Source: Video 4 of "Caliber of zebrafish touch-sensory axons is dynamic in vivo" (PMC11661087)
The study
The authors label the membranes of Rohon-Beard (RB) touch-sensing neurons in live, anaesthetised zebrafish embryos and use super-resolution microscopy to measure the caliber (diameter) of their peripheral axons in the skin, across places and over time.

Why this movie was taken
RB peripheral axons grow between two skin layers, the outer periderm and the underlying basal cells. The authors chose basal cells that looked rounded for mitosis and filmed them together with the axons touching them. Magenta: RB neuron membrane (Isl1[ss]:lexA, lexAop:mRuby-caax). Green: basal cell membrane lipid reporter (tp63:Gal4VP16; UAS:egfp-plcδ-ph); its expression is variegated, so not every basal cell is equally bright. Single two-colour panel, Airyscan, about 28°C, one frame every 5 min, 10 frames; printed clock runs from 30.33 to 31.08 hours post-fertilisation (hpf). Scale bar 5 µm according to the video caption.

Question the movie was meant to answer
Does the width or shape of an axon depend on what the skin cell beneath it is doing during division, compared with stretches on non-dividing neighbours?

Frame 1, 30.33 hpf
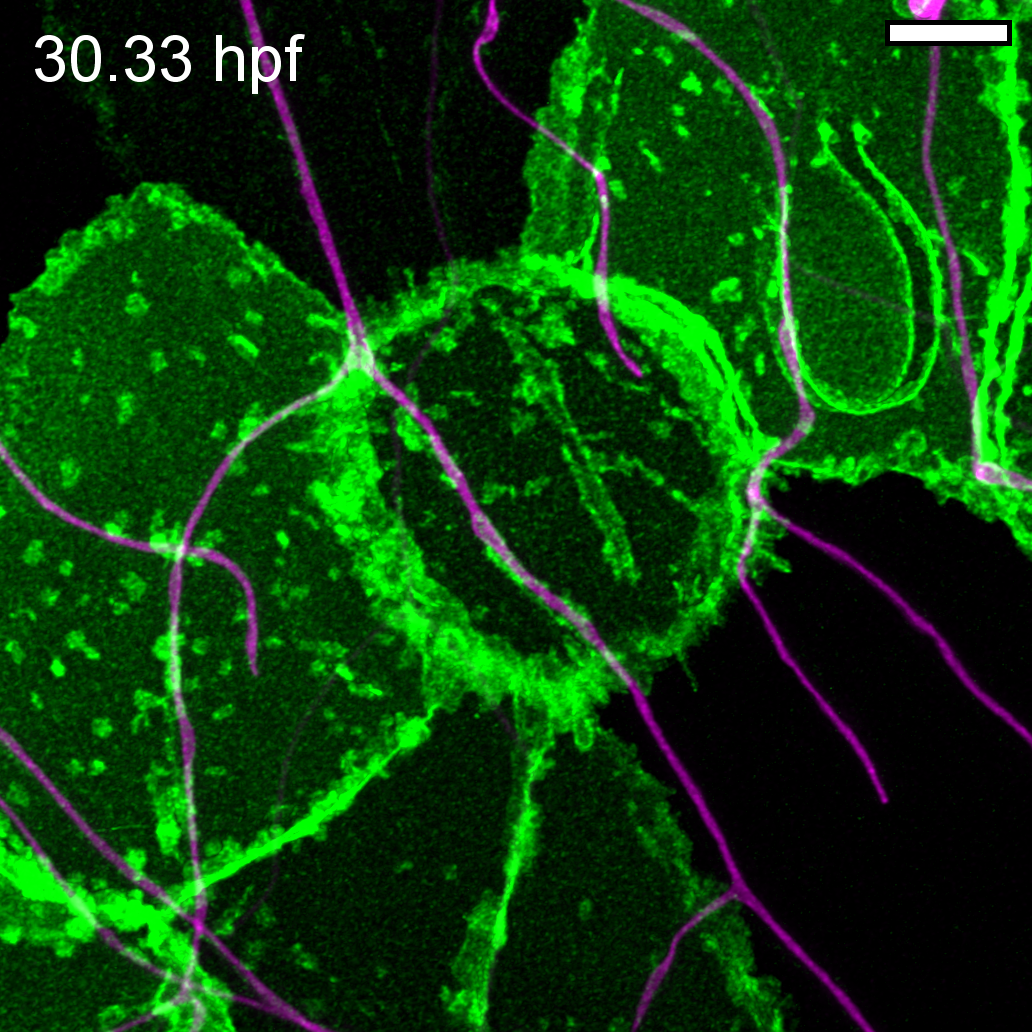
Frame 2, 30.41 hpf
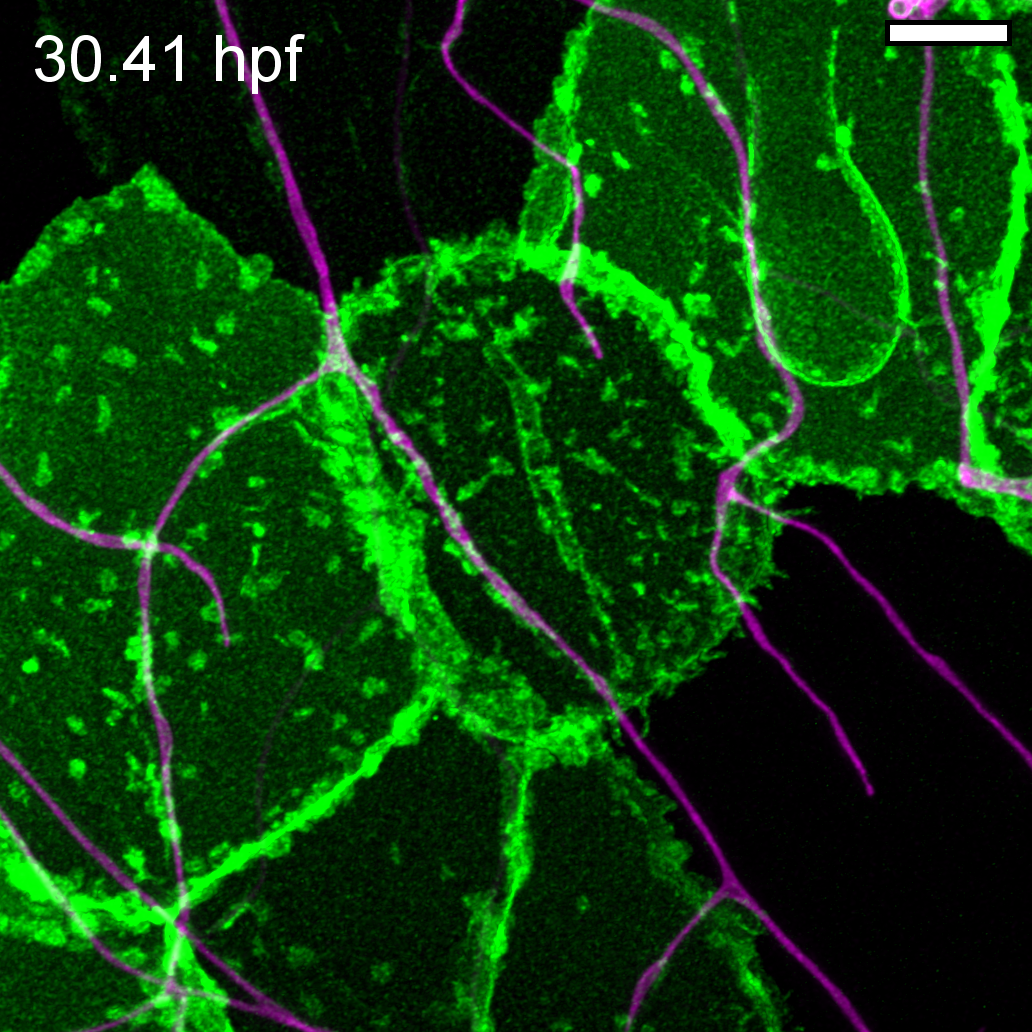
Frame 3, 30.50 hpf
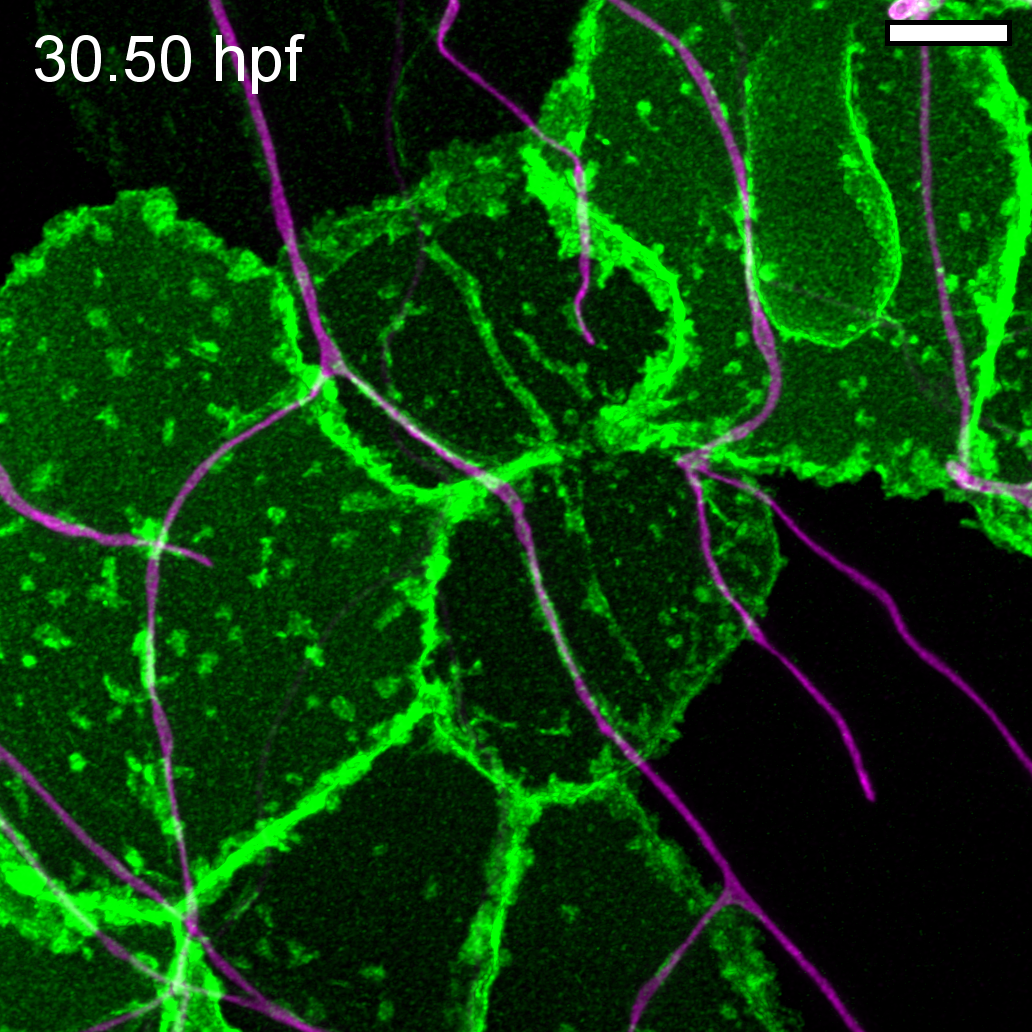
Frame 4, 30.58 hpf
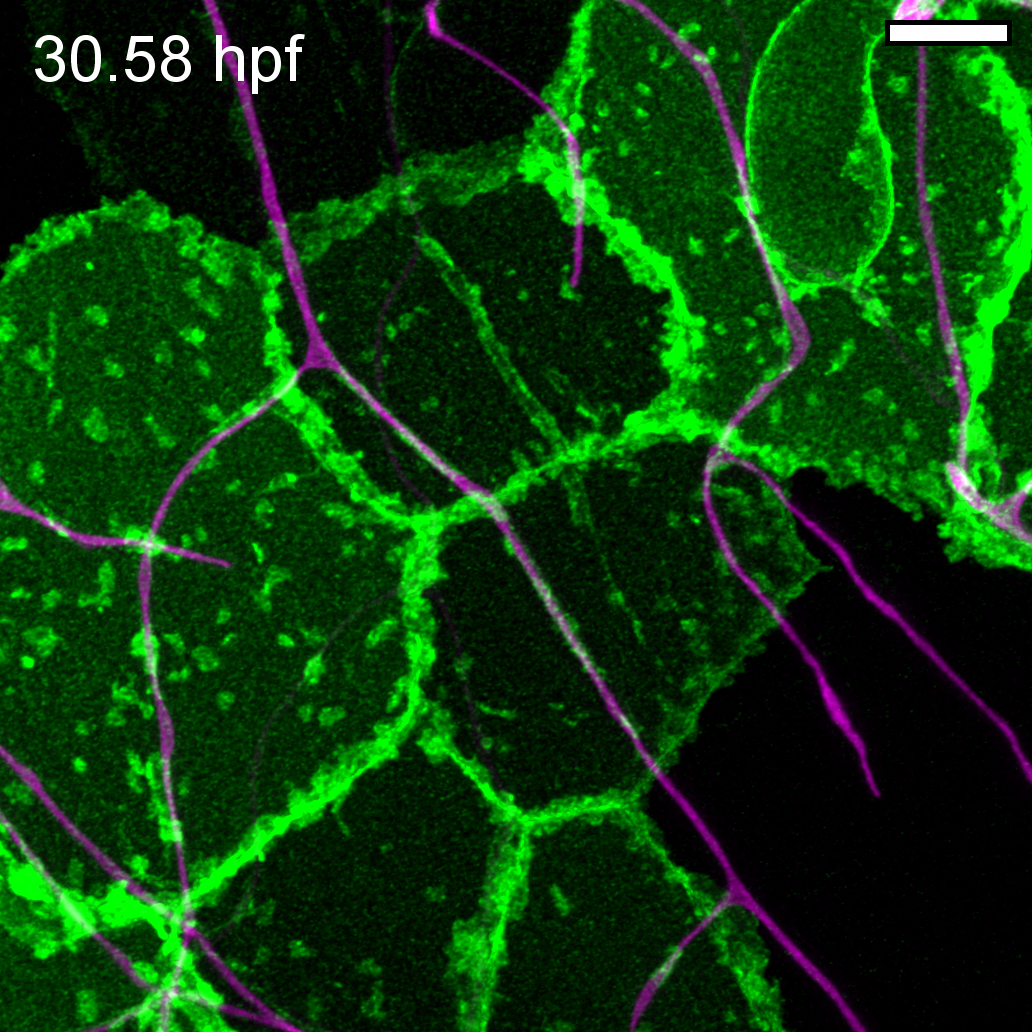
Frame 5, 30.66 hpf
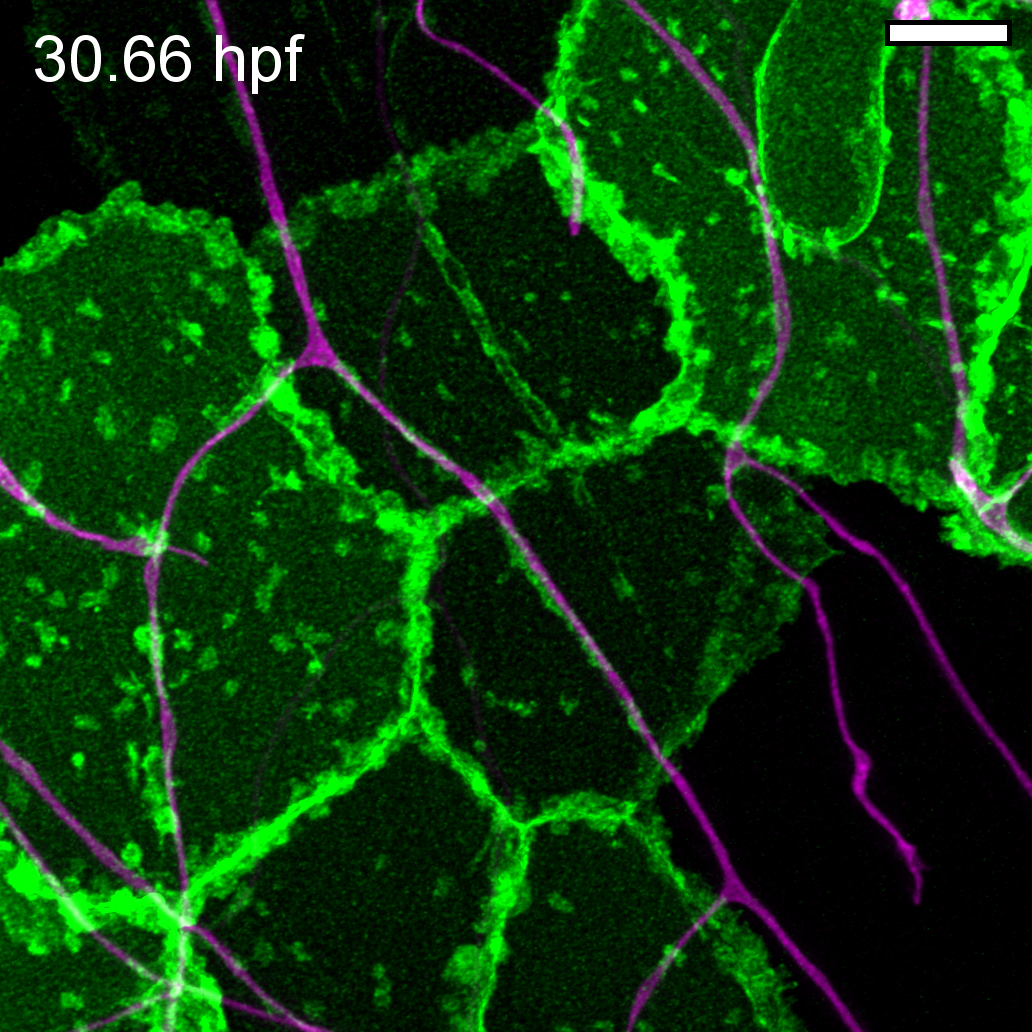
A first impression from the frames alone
Axon-like double membrane track without labelled axon survives division, then disassembles piecemeal. Seen: a straight reporter line runs across the rounded cell, roughly parallel to the crossing axon. It spans both daughters after furrowing, fades first in the lower daughter, then shortens and fragments in the upper one, partly as two parallel edges. Established: axons are needed to maintain basal membrane sheaths. Inference: it could be a sheath around an unlabelled axon, an empty sheath left after an axon withdrew, or a fold. An empty sheath would mean that the skin cell briefly keeps a footprint of a lost axon, even through mitosis.

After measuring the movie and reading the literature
Axon-like skin-cell stripe without visible axon fades
In one dividing skin cell, an axon-like membrane stripe with no detectable nerve fibre in it passed into both daughter cells; in one daughter it vanished within about 10-15 minutes while the stripe along a visible nerve fibre in that same daughter stayed, and in the other it faded slowly into pieces.

Three limits first. This is one stripe in one division. The tests that would identify it (labelling every axon, a z-stack, earlier frames) cannot be run. And its faster loss than a control holds in only one of two daughters.

Basal skin cells of young zebrafish gather the lipid PIP2 into narrow stripes where touch axons lie on them, an early step in sheath formation; the green reporter binds PIP2. Here one dividing cell carries two such stripes, one along a bright labelled axon and one with no labelled axon.

The second stripe is real and resembles the first. Peak excess is 139 against 144 in frame 3, and width about half a micrometre; both can show two edges. In all eight usable frames its red signal is no higher than its flanks, while a dim axon nearby reads 17-22. Frames 6 and 10 are excluded because the colours are shifted by 1.3-1.8 µm, an artefact that would make any stripe look empty. The stripe spans the mother and both daughters.

Its loss differs between daughters. In the lower one it falls 94, 66, 32 within ten minutes, reaching background apart from short remnants, while the labelled axon's stripe in that cell stays 129, 119, 119 and is still 91 in frame 8. Bleaching or flattening alone cannot do that. In the upper daughter it breaks into pieces over about 35 minutes, but its average fading, 149 to 68, is close to that of the labelled stripe, 169 to 74. Special disassembly there is not shown.

The favoured reading, at about even odds, is a footprint of a withdrawn axon branch. The stripe's top end meets a dim axon at the cell edge. Against this, that dim axon has almost no stripe of its own, and a labelled tip retracting over these cells left no trail, although it had no clear stripe to leave. A fibre below detection is a serious rival, since axon labelling varies several-fold and the red background is clipped. A fold is less likely.

The paper shows the stripe in Figs 7A and 8C without comment. Jiang et al. 2019 already reported that axons induce these stripes in minutes, that they vanish soon after axotomy, and that rare dendrite-free sheaths in flies may outlast retracted dendrites. What is left is an uninjured example followed through mitosis, with an internal control in one daughter. Rosa et al. 2023 could not be read, so even that is provisional. Filming a labelled branch as it leaves a cell about to divide would settle it.

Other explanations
(a) Axon unlabelled or below detection, still present at first or throughout: about 33%. For: labelled axons here differ about 7-fold in red; red background is clipped; the upper daughter's stripe fades about as slowly as an occupied one. Against: even the dim axon is easily detected; early loss in the lower daughter beside a persisting occupied stripe; fragments not retreating from one tip. Needed test: pan-axonal label; cannot be run.
(b) Cortical fold, mitotic ruffle or imprint of a periderm border: about 14%. For: rounded cell is full of ruffles and has a second short line; stripe is best at mitosis and fades as the cell flattens. Against: axon-like constant width, about 10 µm continuity, survival well after flattening in the upper daughter. Needed test: z-stack; cannot be run.
(c) Channel offset or ghost: about 3%. Offset is real in 2 of the 8 frames measured, but the stripe lies beside the labelled axon's own stripe in well-registered frames.
(d) Bleaching or flattening: rejected as sole cause in the lower daughter, not excluded in the upper.

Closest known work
Nearest opened: PMC6450671 (Jiang et al. 2019, eLife). Same: epidermal PLCδ-PH-GFP stripes in zebrafish basal cells are induced by axons, frequently appose axons by 32 hpf, form minutes after a growth cone passes and disappear soon after laser axotomy; in fly larvae about 5% of sheaths lack a dendrite and are suggested to persist after dendrites retracted. Left as new: an axon-free-looking stripe, without injury, followed through a mitosis into both daughters, with loss in one daughter beside a persisting occupied stripe.
PMC12114523 (published form of source): opened by keyword, no mention. PMC8200473 (review): opened by keyword, no such case in passages returned.
Not readable: Rosa et al. 2023, PMC9816649, the likeliest place for a prior description, and Rasmussen 2015, PMC4293411. Novelty is therefore provisional.

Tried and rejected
Selective loss in both daughters: dropped after a same-metric re-test; it holds in 1 of 2. Comparing line and control with different measures (checks vs 31): replaced by a check. Ridge census of the whole field for other axon-free stripes: mostly picked cell borders and found the known line only in some frames, so it failed its positive control; no frequency is claimed. Colocalisation in f6 and f10: rejected for channel offset. Two edges as a sign of emptiness: rejected, the occupied stripe shows them too. Retracting tip as a trail test: negative but weak. Best-path intensities favour surviving fragments, and some null paths hit borders. Drift correction is approximate. Searches for persistence after retraction and inheritance through mitosis found nothing closer.

